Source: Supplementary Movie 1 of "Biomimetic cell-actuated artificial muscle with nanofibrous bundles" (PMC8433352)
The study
The authors build a fibre-shaped biohybrid artificial muscle. Mouse C2C12 myoblasts are seeded on a collagen-coated sheet of electrospun hydrophilic polyurethane nanofibres overlaid with aligned carbon nanotubes. The sheet is rolled up ("biscrolled") into a fibre, then kept in growth medium for 2 days and differentiation medium (2% horse serum plus IGF-1) for 6 days.

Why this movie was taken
It is the functional test of the cell-laden fibre under electrical field stimulation. Pulses of 80 V, 15 ms long, are given at 0.5 Hz (one every 2 s); the printed label "0.5Hz" is this stimulation frequency. Green is calcein-AM, a dye retained in the cytoplasm of live cells, used here to make the fibre easy to track; it is not a calcium sensor. Single panel, fluorescence microscope. The exact day of filming, frame interval and scale are not given, there is no clock or scale bar, and the pulses are not marked in the two frames seen. Many frames in the file are repeats.

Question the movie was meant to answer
Does the cell-laden fibre move or change shape during electrical stimulation, and if so, where, how far and with what timing?

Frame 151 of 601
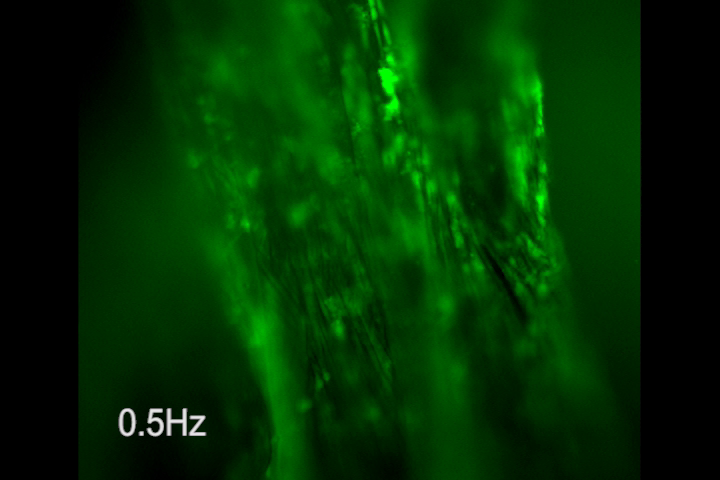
The system is a small engineered muscle in which mouse C2C12 cells grip a collagen-coated polyurethane and carbon-nanotube sheet rolled into a fibre. In differentiation medium such myoblasts leave the cell cycle, fuse into multinucleated myotubes and assemble sarcomeres, with the aligned nanotubes expected to orient them along the fibre. In mature myotubes, a field pulse depolarises the membrane, voltage sensors in the membrane open ryanodine receptors, and the released calcium lets myosin pull on actin. Adhesions pass that force to the scaffold. One pulse every 2 s should leave time to relax, so the test is whether cells twitch separately, and together strongly enough to move the fibre.

For now the fibre carries many living cells: calcein is retained in clusters and short rows, many running roughly lengthwise beside dark, straight strands that are probably scaffold bundles or folds. The live cells look unevenly spread, with dense groups along one edge and an inner ridge, although the thick roll puts much of the tissue out of focus, and dim regions need not lack cells. Calcein shows viability, not calcium or fusion, and I cannot resolve definite myotubes or striations. One frame cannot tell whether the fibre is resting or contracting, so this is only a positional reference.

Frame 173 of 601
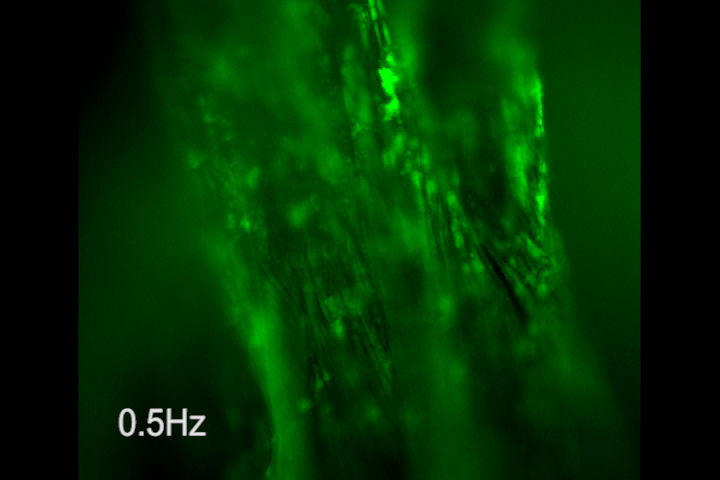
The fibre holds its position and shape over this stretch, with no twitch I can detect. The live-cell clusters on the inner ridge and along the free edge stay in register with each other and with the dark strands between them. The slight variation in calcein brightness has no accompanying displacement, so I would not read it as a contraction or a change in viability.

This stillness does not show that the cells cannot contract. The interval may fall between pulses, since pulse times are unmarked and the real time spanned is unknown, and repeated frames may hide part of a cycle. If a pulse did fall here, any shortening was probably too weak or too local to bend the rolled polyurethane and nanotube scaffold, or it ran along the focus axis. Immature sarcomeres or unsynchronised cells would give the same result. For now this is a stable baseline against which a later twitch can be judged.

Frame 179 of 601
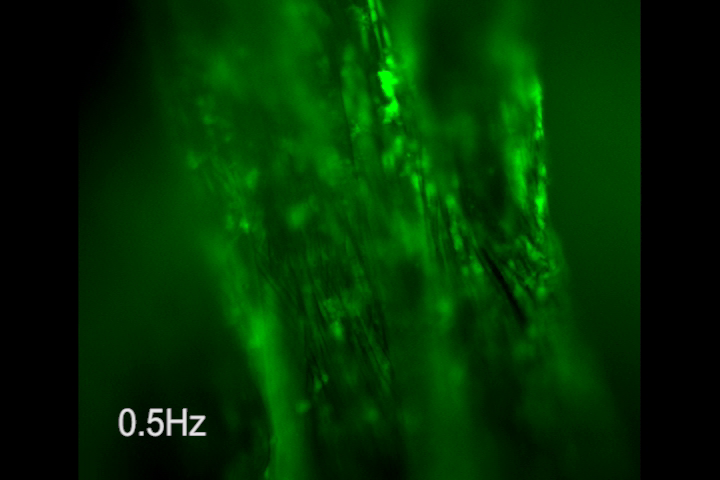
The fibre makes what is probably its first small twitch of the series. Between 175 and 177 the live-cell clusters on the inner ridge and free edge jump together down the fibre and slightly away from the free-edge side, by about 7% of the main cluster's length. By 179 they have come only about halfway back. The far flank moves the same way but nearly a fifth less. Strands in the middle of the roll soften at 177, more than those beside the ridge, and are crisp again at 179, which suggests that part of the movement was through focus, as if the fibre bent or tilted.

A quick jump followed by a return fits myotubes shortening together after a pulse. As calcium is pumped back into the sarcoplasmic reticulum, the force would fall and the elastic polyurethane scaffold could spring back. The ridge and edge keep their mutual spacing, so I see no local shortening, and the source of the pull could lie elsewhere. The uneven shift makes a simple stage knock less likely, but a direct field effect on the conductive nanotubes would look similar. Repetition every 2 s would show pacing, but not that cells generate the force; a cell-free fibre would test that.

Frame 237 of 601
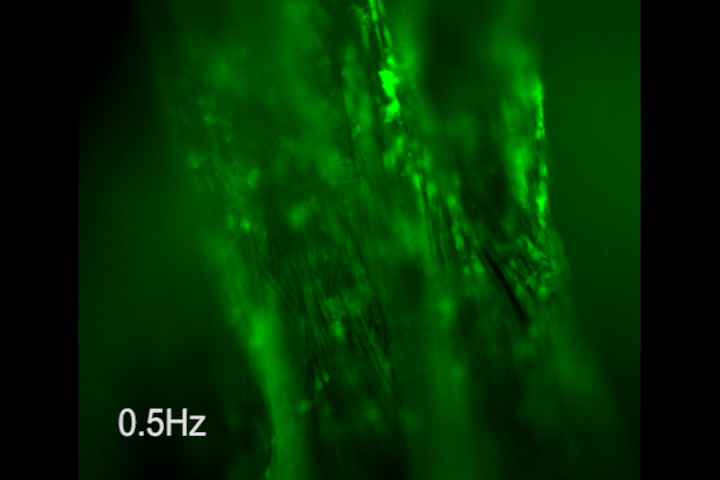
The fibre finishes recovering from its first movement by about frame 185 and then rests, with no second twitch that I can detect. The live-cell clusters on the inner ridge and the free edge slide a little farther back, then keep their positions, spacing and sharpness through 237. The recovery is not complete: the region settles down the fibre from its earlier resting place, by roughly a third of the first jump. The roll has probably reseated slightly, through friction or viscous give in the scaffold, although some retained tension cannot be excluded.

A long quiet phase after a brief movement is what single, unfused twitches would give. In skeletal muscle generally, calcium is cleared within a fraction of a second, so at one pulse every 2 s the myotubes should relax between pulses. The new position shows no slow drift, so tension is not visibly building. An isolated disturbance would also be followed by stillness, so this does not strengthen the case for contraction. A later movement, matching in direction and spacing, is still needed to show pacing.

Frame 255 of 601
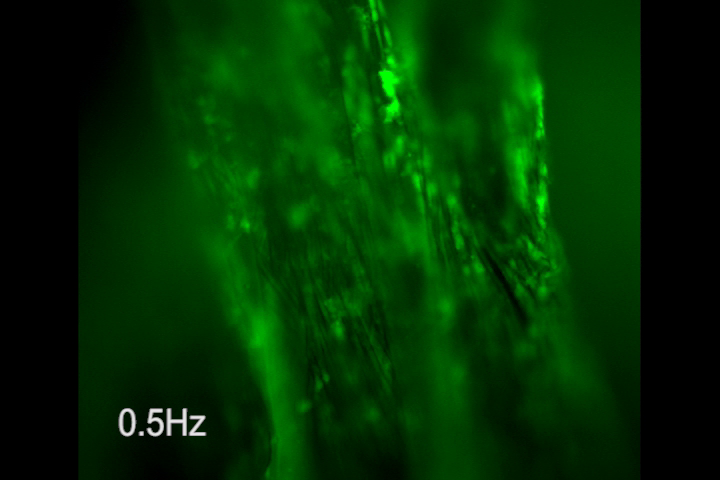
The fibre stays at its resting length and shape, so I see no second twitch here either. The live-cell clusters on the inner ridge and along the free edge keep their spacing from each other and from the dark strand between them. The fine strands also stay sharp, with none of the brief blurring that accompanied the earlier movement.

This lengthens the quiet phase without showing what ends it. If the earlier movement was a paced twitch, the myotubes are probably relaxed between pulses, with their calcium back in the sarcoplasmic reticulum and little force reaching the scaffold. The lack of creep also argues against a slowly building contracture or a gradual loss of cell grip, at least at this resolution. A pulse that failed to recruit enough cells to move the roll would look the same, and without a known frame interval I cannot say whether a 2 s cycle has passed.

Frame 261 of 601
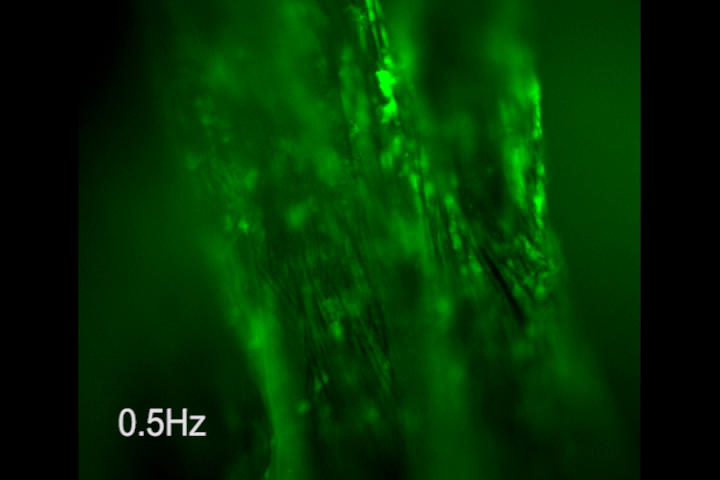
The fibre moves again, probably its second twitch. Between 255 and 257 the inner-ridge and free-edge clusters jump together down the fibre and away from the free-edge side, by about 13% of the main cluster's length. By 261 they are back at their starting level along the axis. The outward jump and the return each take no more than a few frames, as expected if myotubes shorten together and the stretched polyurethane pulls the roll back as calcium is removed.

Recovery is incomplete sideways: the ridge and free edge keep most of their sideways shift, while the lower far flank keeps only about a quarter, so the roll may still be slightly bent or swivelled. At the peak the far flank also moves about a tenth less than the ridge. Focus changes little this time, with only a slight softening in the middle of the roll.

Direction matches the first movement about 80 frames earlier, making an isolated knock less likely. Two events cannot establish a 2 s rhythm, and field forces on the nanotubes would be paced too. Ridge and edge keep their mutual spacing, so I still see no local shortening, and the pull may come from elsewhere.

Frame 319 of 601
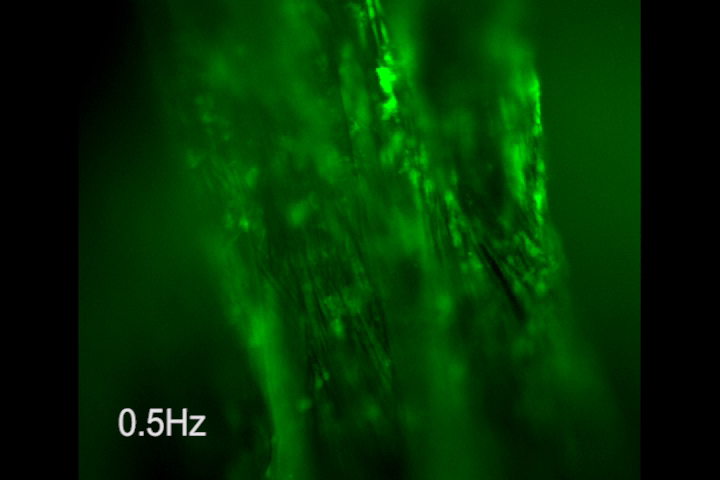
The fibre completes its second response in a late step rather than staying quiet. After 261 the inner ridge, free edge and dark strand waver slightly along the axis. Between about 275 and 281 they then shift together back up the fibre by roughly a third of the original jump, past the level they held before it. The far flank shares this step but moves less in total. From there the region only creeps a trace farther up through 319, and I see no third outward jump.

The step begins about 20 frames after the jump and runs in the return direction, so it is not a new contraction of the same kind. It could be remaining muscle force finally falling as calcium returns to store, or the polyurethane roll held by friction and then slipping free; a delayed passive recoil would look the same. The slow creep fits viscous settling of the scaffold.

Two brief outward movements with long pauses fit separate twitches better than a building contracture, although paced field forces on the nanotubes would leave the same pauses. A paced fibre should move again near frame 340, in the same direction.

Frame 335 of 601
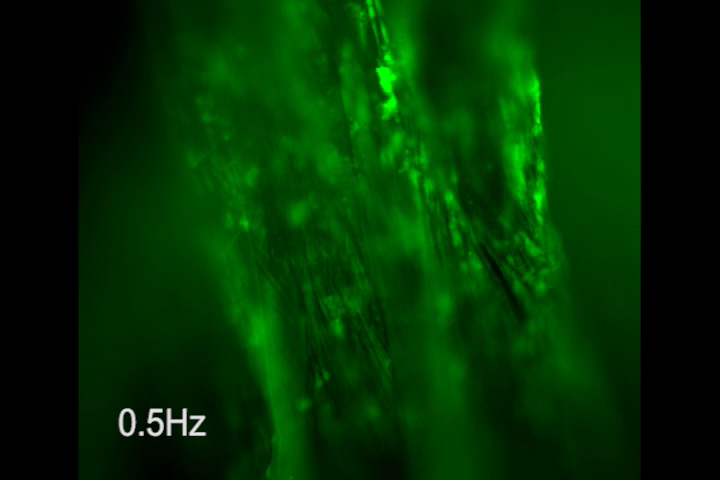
The fibre is still at rest, just short of the point near frame 340 where a paced twitch would be due. The inner-ridge clusters, the free edge and the dark strand between them hold their positions throughout, and the fine strands stay sharp, so the roll neither shortens nor bends measurably.

The useful point is what does not happen late in the pause. In other cultures, differentiated myotubes can twitch spontaneously and out of step with one another, yet here no cluster jitters or tugs at its neighbours. If muscle cells drove the two earlier movements, they are probably relaxed and waiting for a stimulus, although weak twitches in single cells could be held still by the stiff scaffold or hidden by the out-of-focus tissue. The quiet also fits paced field forces on the nanotubes, so it does not separate the two explanations, and the rhythm remains untested.

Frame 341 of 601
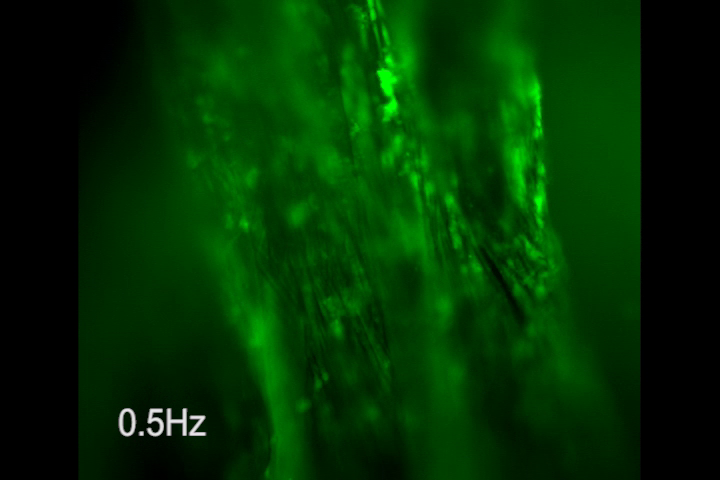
The fibre makes a third brief movement, and its timing now makes a paced response likely. It begins between the quiet frame 335 and 337, about 80 frames after the previous onset and a little earlier than my estimate of 340. At 337, a frame that mixes two moments, the inner-ridge and free-edge clusters are smeared lengthwise. They are displaced farthest down the fibre at 339, by roughly 8-9% of the main cluster's length. By 341 they are only about halfway back.

If muscle drives this, the pulse probably made many myotubes release calcium almost together, and the return reflects calcium reuptake and elastic recoil of the polyurethane. If 80 frames equal the 2 s period, the displacement outlasts the 15 ms pulse. That fits a twitch, but a damped recoil after a field force on the nanotubes could last as long.

The far flank moves some 40% less than the ridge and edge, and mid-roll strands soften at 339 while those beside the ridge stay sharp. The roll therefore seems to bend, tilt or shear slightly rather than slide as a rigid block. Ridge and edge stay within a small fraction of the shift of each other, so I still see no clear local shortening.

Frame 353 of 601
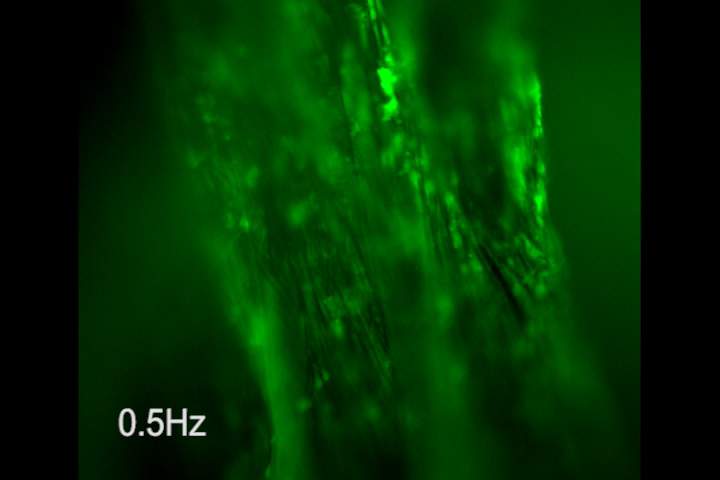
The fibre stays partly displaced after its third movement, then begins a late return. From 341 to 349 the inner-ridge clusters, free edge and dark strand barely move, holding nearly half of the outward shift down the fibre. From about 351 they start to slide back up, a small distance by 353. I see no second outward twitch, and the ridge and edge keep their spacing.

If 80 frames are one 2 s cycle, the fast part of the recovery takes about an eighth of a second and the pause lasts about 0.2 s more. A fast then slow recovery is plausible for muscle: in related work, single C2C12 myotubes on nanotube sheets took about 0.34 s to relax halfway, and a free cell-laden sheet about 0.18 s (PMC4879622). The flat pause is less like a smoothly falling force, however, and could be the roll held by friction before it slips. A passive field response followed by the same sticking remains possible. The renewed slide resembles the late step about 20 frames after the second movement. The next paced movement should begin near frame 416.

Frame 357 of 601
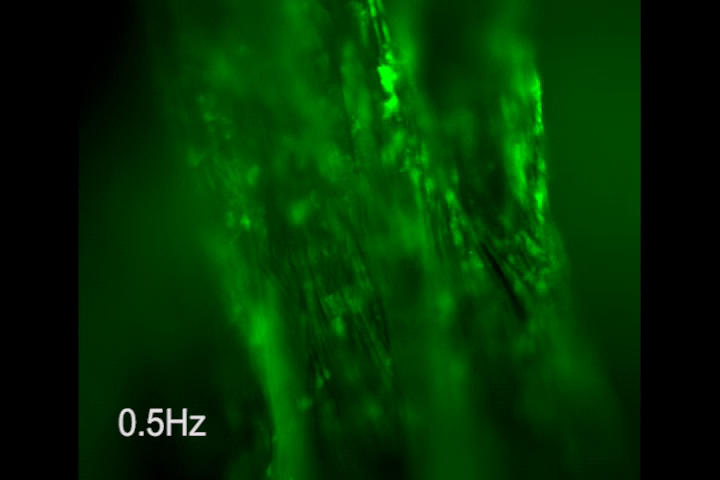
The fibre carries on the late return it began near 351. Between 353 and 357 the inner ridge, free edge and dark strand shift together back up the fibre by about half the size of the third outward jump, ending slightly beyond where they rested before it. Frame 355 looks doubled because it mixes two moments, but the positions on either side form one continuous slide. The far flank shifts the same way, though less.

This is not a fourth twitch, because it runs opposite to the outward jumps. It comes about 20 frames after the third movement, much as a similar upward step followed the second, so it is probably a late part of the response rather than a chance nudge. If 80 frames equal 2 s, the delay is about half a second. Remaining muscle force may be fading as calcium is stored, or the roll may stick and then slip free under elastic recoil; the movie cannot tell these apart. The smooth passage through intermediate positions argues against a join in the footage, so the forecast near 416 should hold. Calcein stays retained, so nothing suggests cell damage.

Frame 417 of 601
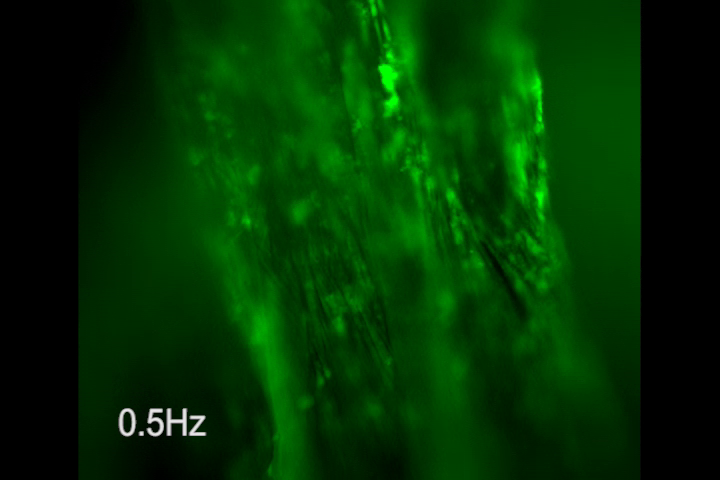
The fibre rests but slowly creeps, and has not begun the fourth movement I expected near frame 416. The inner-ridge clusters, free edge and dark strand keep their spacing and sharpness. Over the interval they drift slightly farther up the fibre and back toward the free-edge side, by a distance much smaller than an outward jump and mostly early on. No brief excursion interrupts this pause.

This does not count against pacing, since a start one or two frames late would still fit.

The creep continues the direction of the late return and slows with time, as expected of a polyurethane roll giving viscously after it slips. If myotubes drove the earlier movements, they are probably relaxed here, with calcium stored, and the last trace of tension may also be fading. No patch tugs at its neighbours, so spontaneous firing of single myotubes is either absent or too weak to move the scaffold.

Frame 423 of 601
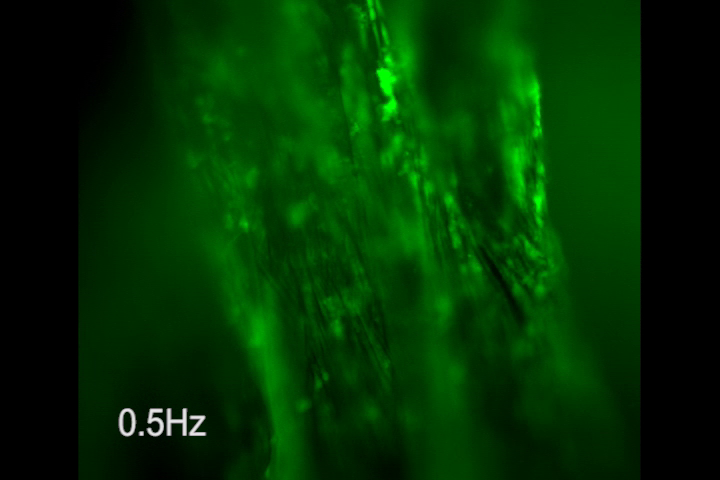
The fibre makes a fourth brief movement, two or three frames after my forecast, so paced driving now looks firm. It is still at rest at 417, but by 419 the inner-ridge clusters, free edge and dark strand have moved together down the fibre by about 13% of the main cluster's length, similar to the second movement. They are returning at 421, but at 423 they still hold nearly half of the lengthwise shift and most of the sideways shift.

If myotubes drive it, one pulse probably released calcium in many cells together, and the return reflects calcium reuptake with recoil of the polyurethane. At 419, a frame that does not mix two moments, mid-roll strands soften while those beside the ridge stay crisp, and the far flank moves less than the ridge. That uneven change supports slight bending or tilting through focus.

The ridge and edge keep their spacing, so no local shortening is visible, and a paced field force on the nanotubes with damped recoil still fits. A cell-free or contraction-blocked fibre would separate these.

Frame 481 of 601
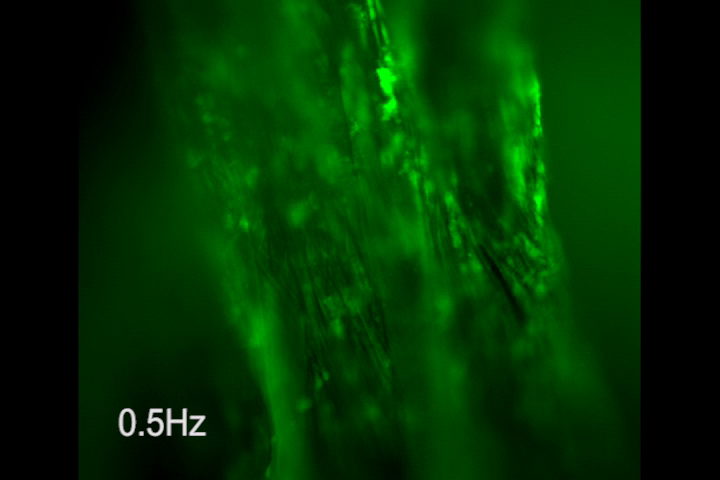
The fibre stops moving after its fourth movement without returning to its earlier resting place. By 425 the inner-ridge clusters, free edge and dark strand reach a nearly fixed level. They make one small further step up the fibre near 437, then hold still to 481. They rest down the fibre from their place at 417 by about a third of the outward jump. The small step comes about 18 frames after onset, close to the delay of the late returns after the second and third movements, but it is much weaker.

The held position is too flat to look like slowly fading muscle force, so the roll is more likely seated differently on its surroundings, although steady retained tension cannot be excluded. If 80 frames equal 2 s, the quiet after the small step lasts about a second, as expected of unfused twitches if myotubes drive them. The resting level has moved both ways from one pause to the next, so there is no steady ratcheting.

Calcein is also still retained, with no patch visibly emptying. Long, strong pulses can permeabilise membranes in other systems, so this argues against gross leakage here, though not against small or slow losses. The next paced movement should begin near frame 498.

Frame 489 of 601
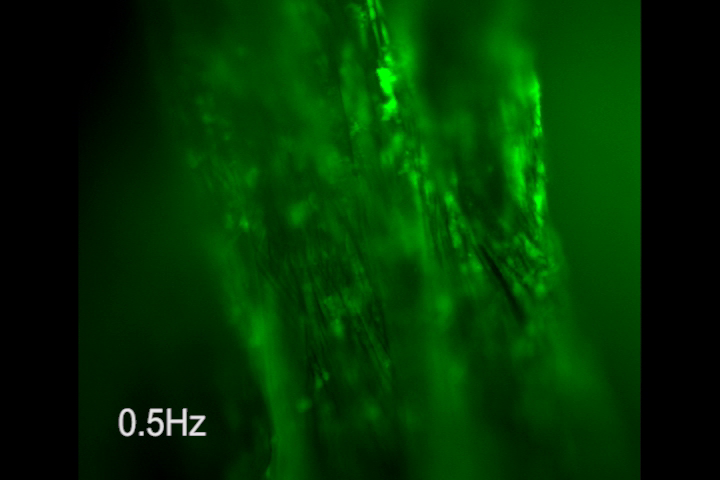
The fibre is still at rest late in the pause, about nine frames short of the movement forecast near frame 498. The inner-ridge clusters, free edge and dark strand keep their positions and sharpness through 484 and 488, so the roll neither shortens nor bends detectably. If 80 frames equal 2 s, this adds only about 0.2 s of quiet. Any myotubes that drove the earlier movements are therefore probably still relaxed, with calcium stored and few myosin heads pulling on actin.

The signal brightens slightly by 488, but it does so in the cell-free medium beside the fibre too. That points to a lighting change rather than to the cells, and calcein would not report calcium release before a twitch anyway. The stillness adds no evidence for muscle over a paced field force on the nanotubes, since both predict a quiet fibre before the next pulse.

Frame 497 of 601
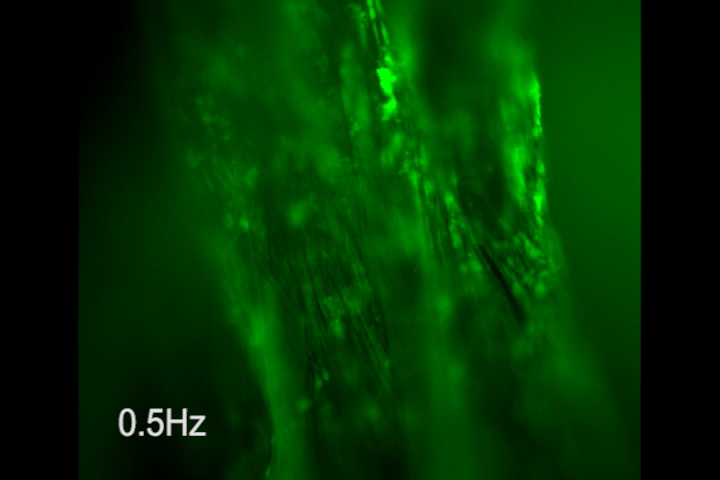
The fibre stays at rest right up to the edge of the forecast, and no fifth movement has begun by frame 497. The inner-ridge clusters, the free edge and the dark strand keep their positions and mutual spacing at 492, 496 and 497, with no lengthwise smear or softening of the fine strands. If myotubes drive the movements, they are probably still relaxed, with calcium stored.

This does not count against pacing. The last movement came two or three frames later than expected, so a start anywhere from about 498 to 502 would still fit. No slow lead-in precedes it so far, as expected if a pulse, rather than gradually building tension, sets off each movement, though a paced field force on the nanotubes would also start abruptly.

The calcein signal falls back slightly, again together with the cell-free medium, which supports a lighting fluctuation over dye loss from the cells.

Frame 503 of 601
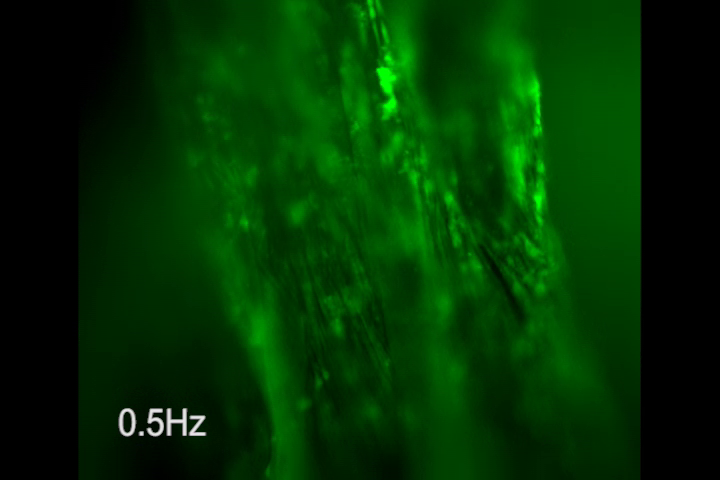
The fibre makes its fifth brief movement on schedule, about 80 frames after the fourth, which further strengthens the case that the pulses set its timing. It is at rest at 497, but by 499 the inner-ridge clusters, free edge and dark strand are moving together down the fibre. They reach their farthest visible point at 501, about 12% of the main cluster's length. At 503 they are back, even slightly above their starting level, with fine strands mostly crisp. Strands are soft across the roll at 501, when that frame does not mix two moments, and the far flank moves nearly a fifth less than the ridge and edge, again suggesting bending or tilting through focus.

If 80 frames equal 2 s, the rise and return fit into about 0.15 s. The third and fourth movements kept a substantial part of their shift much longer, so the recovery is variable. Single C2C12 myotubes and a cell-laden nanotube sheet relaxed more slowly in related work, with half-times of about 0.34 and 0.18 s (PMC4879622). The speed here leaves room for a paced field force on the nanotubes followed by elastic recoil, although stiff scaffold recoil could also speed relaxation. No local shortening is clear. The outward shift is similar to the fourth, so there is no obvious fatigue.

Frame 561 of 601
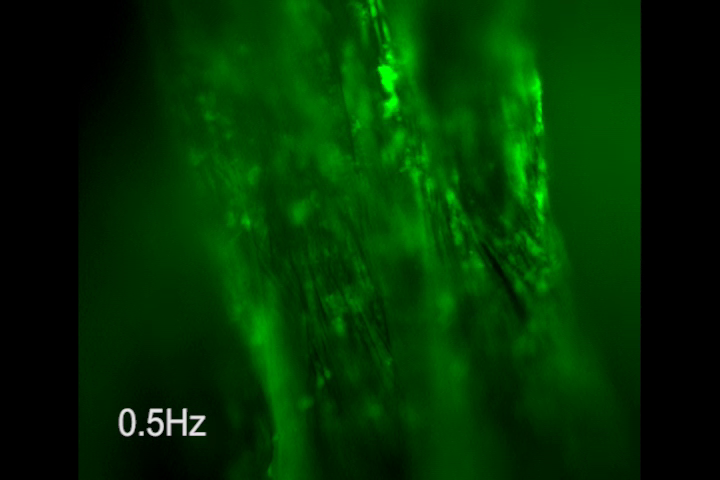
The fibre travels past its earlier resting place after the fifth movement and then rests. Between 503 and 507 the inner-ridge clusters, free edge and dark strand move a little farther up the fibre, to a level clearly above that at 497. They then drift slightly toward the free-edge side through 561, while keeping their spacing and sharpness. I see no separate late step about 20 frames after onset this time, so that part of the response is not constant.

The fifth movement thus undoes most of the downward change in resting place left by the fourth. A roll that sticks and slips on its surroundings could settle at different levels in this way, with the slow sideways drift coming from viscous give in the polyurethane. A fall in retained muscle tension would also let the region shift.

If 80 frames equal 2 s, the quiet stretch lasts more than a second, and resting tension does not visibly build from pulse to pulse. Live-cell clusters keep their calcein and their places on the scaffold, so I see no gross leakage or detachment after five movements. A passive field response would leave the same pause, so the cause stays open. The next paced movement should begin near frame 578.

